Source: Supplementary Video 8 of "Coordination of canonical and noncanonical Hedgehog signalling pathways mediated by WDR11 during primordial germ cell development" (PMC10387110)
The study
The authors compare normal and Wdr11-deficient mouse primordial germ cells (PGCs, the precursors of sperm and eggs) and the somatic cells around them, in embryos, slice cultures and co-cultures.

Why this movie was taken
It is the solvent control in a test of added Hedgehog ligand (Shh-N). Genital ridge cells from a wild-type E10.5 StellaGFP mouse embryo were plated on wild-type NIH3T3/Cas9 mouse fibroblasts, a feeder layer pre-treated with mitomycin C to stop it dividing, and given only the solvent, dimethylformamide (DMF). Green is GFP driven by the Stella promoter, which marks PGCs; the grey image, apparently transmitted light, shows the unlabelled cells. Single panel, 59 frames, confocal microscope. The methods give one image every 15 min for 10 h, but the figure legend says cells were tracked for 16 h, so the exact duration is unsure. No clock or scale bar.

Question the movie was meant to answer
How does a GFP-positive PGC behave and move over time on a wild-type feeder without added ligand?

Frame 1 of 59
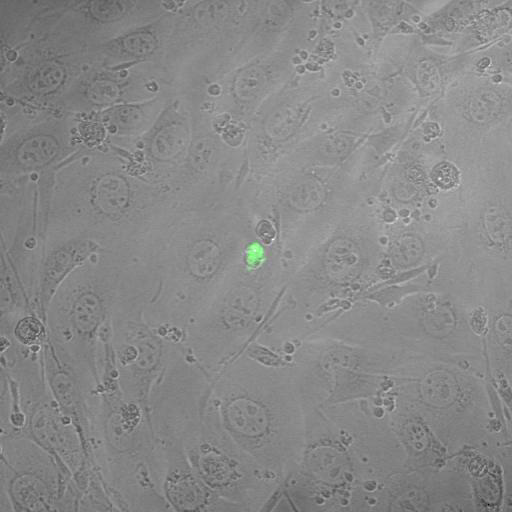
A single primordial germ cell sits on a sheet of much larger fibroblasts, compact and apparently not yet spread. Its strong GFP shows that the Stella promoter has been active, marking it as a germ cell. Its outline is oval with a slightly tapered end, which could be a small protrusion, but one frame cannot show whether it is moving. It lies beside a small, rounded, unlabelled cell, perhaps a genital ridge somatic cell or a dying one.

The NIH3T3 feeders are broad and thin, with large oval nuclei and distinct nucleoli. Mitomycin C crosslinks their DNA and blocks division, so they should serve as a living substrate and a source of secreted factors without overgrowing the culture. The granular clusters and small round bodies on them are probably dead or dying cells.

In the mouse embryo, germ cells around E10.5 are completing their migration from the hindgut to the genital ridges, crawling with actin-driven protrusions and relying on somatic signals such as KIT ligand and CXCL12. Hedgehog has also been implicated in their motility. With only DMF added, this culture will show how far and how persistently the cell moves without added Shh-N, the baseline for judging any ligand effect.

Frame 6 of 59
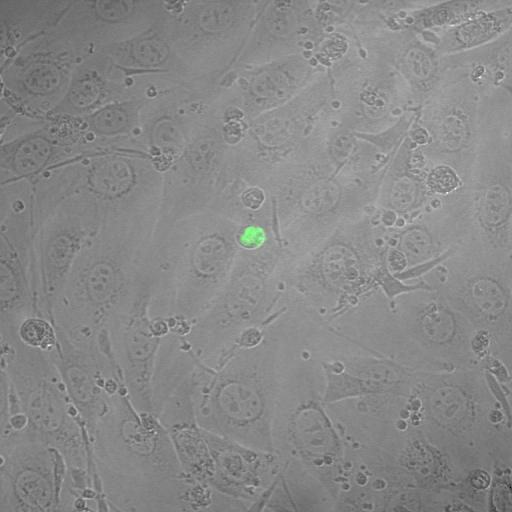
The germ cell is motile without added ligand, but so far it moves in a short step rather than a sustained run. It first draws out a pointed tail, then pulls it in as the body advances toward the opposite side. It then creeps on more slowly while alternating between round and oval. Its net shift is a little under one cell diameter relative to the neighbouring feeder nucleus, over about 75 min if the 15-min interval holds. The order suggests that the tapered end seen at the start was a trailing rear, not a leading protrusion, probably retracted by actomyosin contraction as adhesions released. GFP remains strong.

The small unlabelled neighbour parts from the germ cell and travels farther in the same general direction, making a viable somatic cell more likely, although passive displacement is possible. Several feeders reshape their edges and processes, so the substrate itself is alive and may add some movement of its own.

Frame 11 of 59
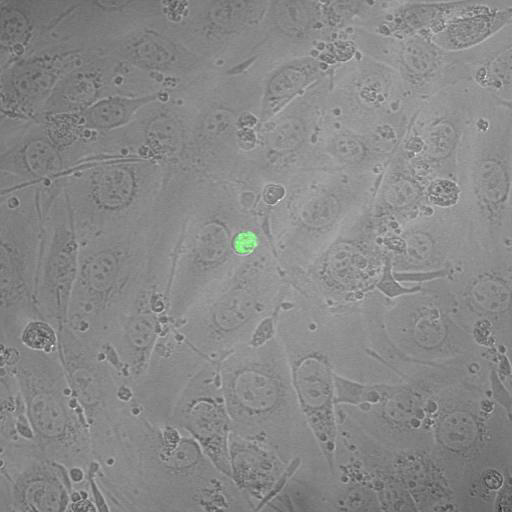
The germ cell has largely stopped translocating and settled into a compact, nearly round shape. It shows no lasting tail or broad leading protrusion, and wobbles in place before drifting less than half its diameter toward the adjacent feeder nucleus. The gap to that nucleus closes further because the nucleus itself shifts, so it was an imperfect reference for the earlier step. Strong GFP and an intact outline argue against lysis. Probably the cell is in a weakly adherent, unpolarised phase between steps, though failing attachment could look similar.

The small unlabelled neighbour keeps moving away, by about one of its own diameters, while changing from round to angular to bean-shaped. That deformation supports a living, motile cell over a passively displaced corpse.

Around them the feeders remain active: one soon loses a triangular process, while another draws out a long tapered end. Fibroblasts blocked from dividing still remodel their cytoskeleton, and traction or movement beneath the germ cell could account for part of its small drift.

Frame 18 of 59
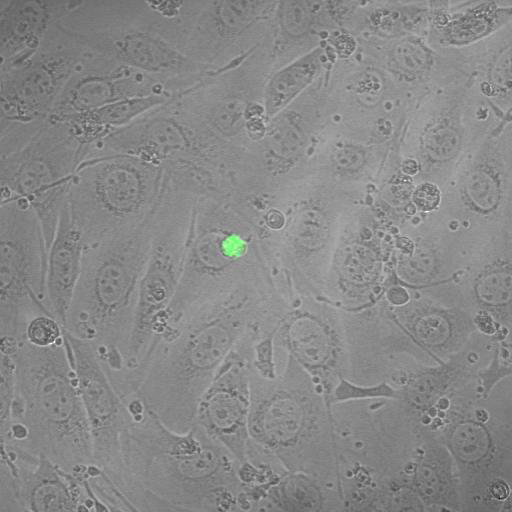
The germ cell resumes crawling and climbs onto the nuclear region of the adjacent feeder. It first shifts about half a diameter the other way, then reverses and covers nearly a full diameter in about an hour if the 15-min interval holds, until its projected edge overlaps the feeder nucleus. The detour leaves a net shift of only about half a diameter over roughly 105 min. The nucleus moves about a third as far during the approach, mostly sideways to it, so the closing is mainly the germ cell's own displacement. The overlap suggests it crawls over the fibroblast, though a single plane cannot prove that. It stays compact, and its slightly scalloped margin could reflect small blebs or merely uneven GFP. Reversing direction with no stable tail fits weak, short-lived polarity.

The unlabelled neighbour also turns back, so its earlier departure was not persistent; its repeated pinching from round to two-lobed and back, without dividing, supports active cortical contraction.

One feeder moves its nucleus farther than the germ cell travels and broadens, while a stellate one rounds up its cell body. The feeder layer is thus a moving, pulling substrate.

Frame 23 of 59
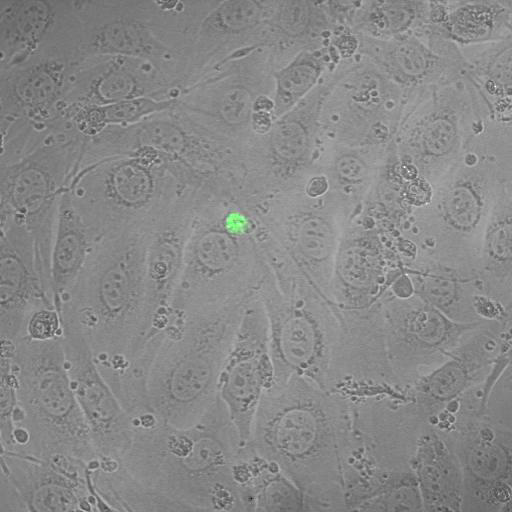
The germ cell makes its clearest step so far, crawling off the feeder nucleus by about one cell diameter in roughly 75 min if the 15-min interval holds. It lingers at first, then speeds up over the last three intervals; the feeder nucleus barely moves, so this is mostly its own locomotion. A GFP-poor bulge appears on one flank, then a longer-lasting one forms on another side, tapers and draws in as the body moves roughly at right angles to it. These are probably blebs or thin protrusions testing for grip without steering the cell. Their weak GFP may simply reflect thinness or position out of focus.

The small unlabelled cell again leaves, travelling over two of its diameters, half of it in one jump, so the two cells are not staying together.

A dark, spindle-shaped cell among the feeders abruptly collapses into a granular clump, then a beaded strand. This suggests blebbing death, perhaps after mitomycin C damage, though its identity is unproven.

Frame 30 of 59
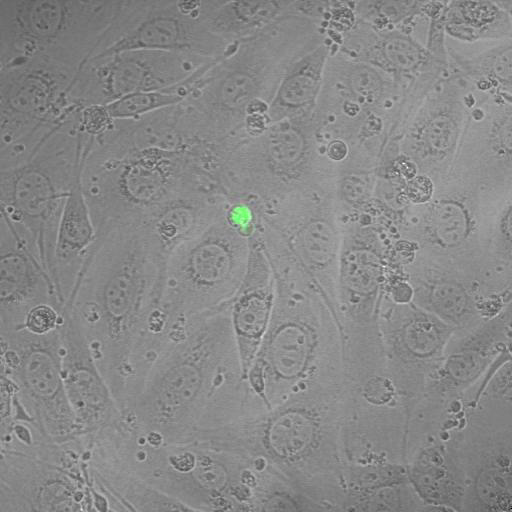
The germ cell keeps one side protruded for most of about 105 min but barely travels. Its body shifts under half a diameter away from the adjacent feeder nucleus, then slips slightly back; that nucleus also retreats, so the widening gap overstates germ cell movement. On the side facing away from the early drift, a bulge forms, draws into a short tail and becomes knob-like, yet persists. It carries dim GFP that at times runs unbroken into the cell body, so it is probably the cell's own cytoplasm, and its position now suits a poorly retracted, uropod-like rear at least as well as the exploratory bleb I proposed. An attached cell fragment remains possible.

By contrast, an elongated feeder advances about two and a half germ cell diameters, its leading process ending near the bulge, and may deform or tug the germ cell.

The unlabelled neighbour travels about two diameters farther, mostly late. Elsewhere, a small triangular cell wedged against a polygonal one abruptly breaks into granular debris, and the long process at their junction disappears with it. The polygonal cell itself stays smooth and intact, so the death, if it is one, is probably its neighbour's.

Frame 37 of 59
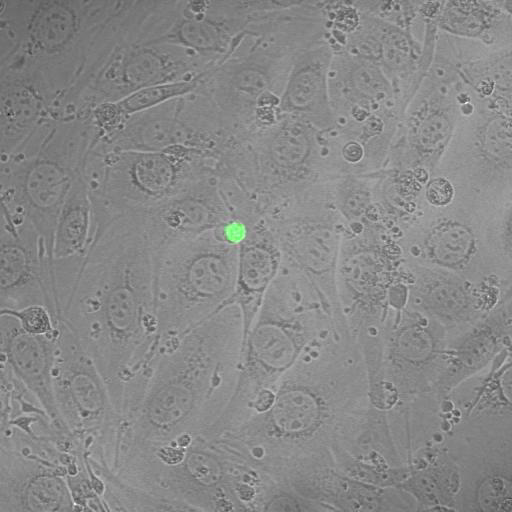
The germ cell wanders, then jumps: it drifts up to three quarters of a diameter over about an hour, slips partly back, then moves roughly one diameter in a single interval. The jump points almost straight at the adjacent feeder nucleus, which stays nearly still, so neither field drift nor that feeder's movement explains it. The pale bulge loses nearly all its detectable GFP and swings around to the flank that then leads the jump, and the cell carries it along. That weakens my uropod reading and favours a leading bleb, although a passive or attached body could also come to lie there. The GFP display has a cut-off, so a thin, dim bulge could look unlabelled.

The elongated feeder advances more than two germ cell diameters, its nucleus broadening and its rear splitting into branches, so the germ cell ends up beside its nuclear region. The jump runs well off the line to that nucleus, so simple pulling by its front is not the obvious cause, though traction by its edge cannot be excluded.

Behind that feeder, a small spindle-shaped cell quickly rounds up and stays intact, suggesting lost adhesion rather than proven death.

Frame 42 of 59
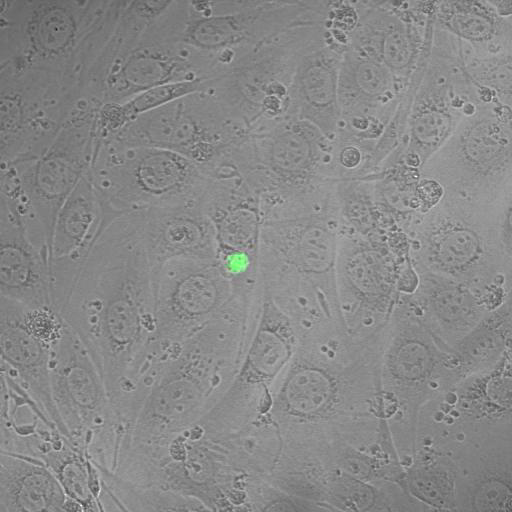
The germ cell runs on: its jump continues into the next interval for about another diameter in nearly the same direction, making two diameters in roughly 30 min, its most persistent movement yet. It ends close to the adjacent feeder's nucleus, creeps for about 45 min, then moves another diameter in one interval, nearly reversing its sideways course. The pale bulge stays near the front of the run, which supports a bleb-like leading protrusion, then shifts to an upper flank and becomes hard to follow. Before the reversal a small GFP-positive corner points roughly the new way, perhaps a brief new front.

The germ cell lands just behind the nucleus of the elongated feeder, which meanwhile advances nearly two germ cell diameters the opposite way. Active crawling therefore fits better than pulling by that feeder's front, though rearward flow across its surface could also carry the cell.

The elongated feeder draws in one rear branch, leaving a single thin tail. Behind it, the spindle-shaped cell that had rounded up becomes teardrop-shaped with fine processes but has granules at its base, so it could be respreading or beginning to fragment. Elsewhere, a rounded cell with a long process abruptly breaks into a granular cluster, probably apoptotic blebbing.

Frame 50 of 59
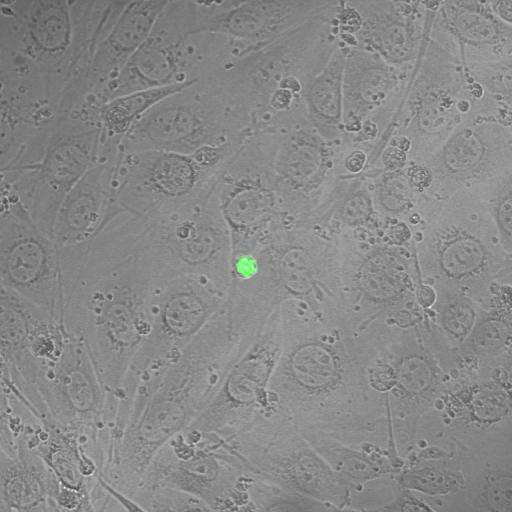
The germ cell returns to a slow, weakly polarised phase, shifting only about half its diameter over roughly two hours if the 15-min interval holds. It briefly puts out a small point facing away from the elongated feeder's nucleus, creeps that way early on, then rounds up and drifts mainly sideways. The point may have been a short-lived leading protrusion. GFP stays strong and the outline compact, so the pause does not look like lysis.

The feeders travel farther. The elongated one moves its now rounder nucleus about one germ cell diameter away, leaving the germ cell behind, so it is not being towed forward. A feeder to one side brings its nucleus closer, accounting for most of that narrowing gap. Farther off, a granular, rounded cell moves a little over one germ cell diameter, drawing out a long, thin trailing process.

The teardrop-shaped cell breaks up early in this interval, shrinking to a dense granular remnant lodged against the rear of a neighbouring feeder. It does not respread, so death is the likelier outcome, although no marker here confirms it.

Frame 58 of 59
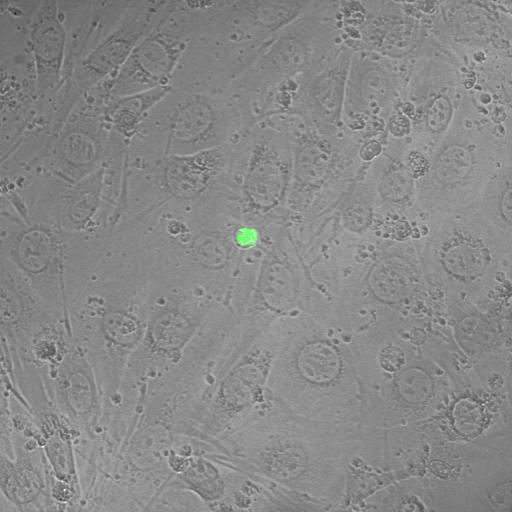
The germ cell makes another discrete step, then returns to slow creep. After barely shifting, it moves nearly one diameter within two intervals (30 min or less if the 15-min interval holds), then less than half a diameter over the next five. The step takes it toward the elongated feeder's nucleus while two flanking feeder nuclei edge the other way or inward, so active crawling fits better than shared drift. The elongated feeder moves its nucleus away mainly afterwards, reopening the gap without drawing the germ cell along.

The cell stays compact, slightly angular and strongly GFP-positive, with no lasting tail. Without added Shh-N, this cell is thus alive and motile, but probably repolarises briefly rather than holding one front. One cell cannot show what Hedgehog would change.

A small, smooth, rounded cell on the feeder layer bursts into a granular cluster within one interval and loses its long process, suggesting blebbing death. The granular, rounded cell with the trailing process stays whole, while its thread thins and appears to separate from it. The original unlabelled neighbour, now two-lobed, moves about one diameter farther off, mostly at the end.

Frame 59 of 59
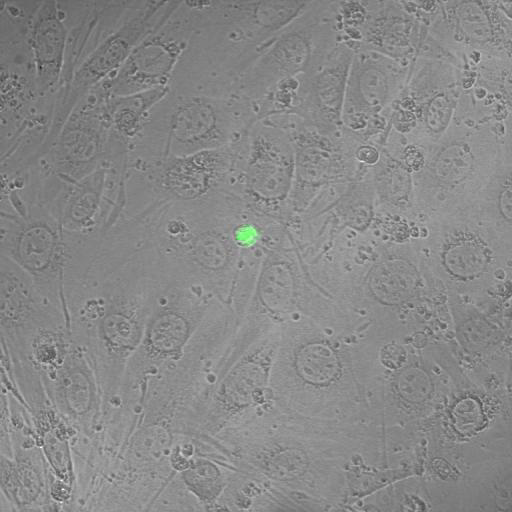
The germ cell ends the movie in another pause, with almost no displacement in this last interval. It stays compact and strongly GFP-positive, and a slight corner on the side away from the nearest feeder nucleus is too small and brief to call a new front. Across the movie, this cell alternated long, weakly polarised pauses with short steps, only one of which ran on in the same direction, so added Shh-N was not needed for movement itself. That does not mean movement without Hedgehog: earlier work treats loss of Wdr11 as what stops NIH3T3 feeders secreting Shh, implying that normal feeders can supply some (PMC7181751). The steps probably reflect brief actomyosin-driven polarity that soon collapsed. With one cell and no ligand-treated comparison here, this remains only a baseline.

The two-lobed unlabelled cell becomes a smoother oval and shifts by about a quarter of its diameter, so its lobes were probably reversible contraction rather than division. Nearby feeders still reshape around their nuclei. If the 15-min interval holds, the 59 frames span about 14.5 h, longer than the 10 h in the methods and nearer the 16 h at 15-min intervals used for a similar assay (PMC7181751).

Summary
A primordial germ cell crawls over living fibroblasts, which give it a surface to grip and probably survival and motility cues. Times assume 15-min intervals. The germ cell takes a short step and retracts a tail (0–1.25 h), rounds up, then creeps over a feeder's nuclear region (by about 4.25 h) and off it (by about 5.5 h). It holds a weakly GFP-positive bulge on one side with little progress (to about 7.25 h). Between 8.75 and 9.25 h it runs about two diameters in one direction, the bulge near its front. It creeps, then steps back sideways by about a diameter (10–10.25 h). It pauses for about two hours, steps once more (12.5–13 h), and creeps to a stop by about 14.5 h. The likely engine is actomyosin-driven polarity that forms and collapses repeatedly. The cell keeps strong GFP, stays compact and does not visibly divide or die. The feeders also migrate and reshape, while several smaller or rounded cells collapse into granular clusters, probably by apoptosis.

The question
Partly answered. On a wild-type feeder without added ligand, this germ cell survives and moves intermittently: long, rounded pauses separate steps of about one diameter, and direction rarely persists beyond one step. Its path totals roughly 10–13 diameters, depending on how much outline jitter is smoothed away, yet frames 1 and 59 place it only about one diameter apart within the field. Frames 18–23, 36–42 and 50–58 show this best, because nearby feeder nuclei often stay still or move differently during its steps. The movie cannot reveal whether added Shh-N changes this behaviour, whether DMF has an effect, or whether the feeder supplies its own Hedgehog, as earlier work implies wild-type NIH3T3 can (PMC7181751). In that study Hedgehog agonists raised germ cell speed and path length in a similar assay. The single cell in the companion Shh-N movie took a shorter path than this one (about 9 against 13 diameters), which shows how little one cell per condition can tell. There is no scale bar and the timing is uncertain.

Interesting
The germ cell's fastest moves fit within single intervals: three of 58 each carry it about a diameter, against a typical sixth of a diameter. This could mean polarity switches on only above a contractility threshold. The burst pattern is clear here, the cause a guess. One-minute imaging with actin and myosin reporters, with and without ROCK inhibition, would test it.

A GFP-poor bulge appears on and off from about frame 19, persists through about frames 24–39, and sits near the leading side of the two-diameter run. It could be a leading bleb, although an attached fragment or a poorly retracted rear is not excluded, and the GFP display cut-off may hide dim cytoplasm. Zebrafish germ cells lead with blebs, whereas mouse germ cells in embryos mainly extend actin-rich protrusions (PMC12998503), so a bleb here might reflect the culture. Membrane and actin labels in z-stacks would distinguish these.

Growth-arrested feeders move as far as the germ cell or farther, notably the elongated one that passes it between frames 30 and 50. They could carry or deflect it, although opposing movements argue against simple towing. I am confident of the feeder motion, less so of its influence. Tracking germ cells relative to labelled feeder membranes, or on fixed feeders, would help separate crawling from transport.

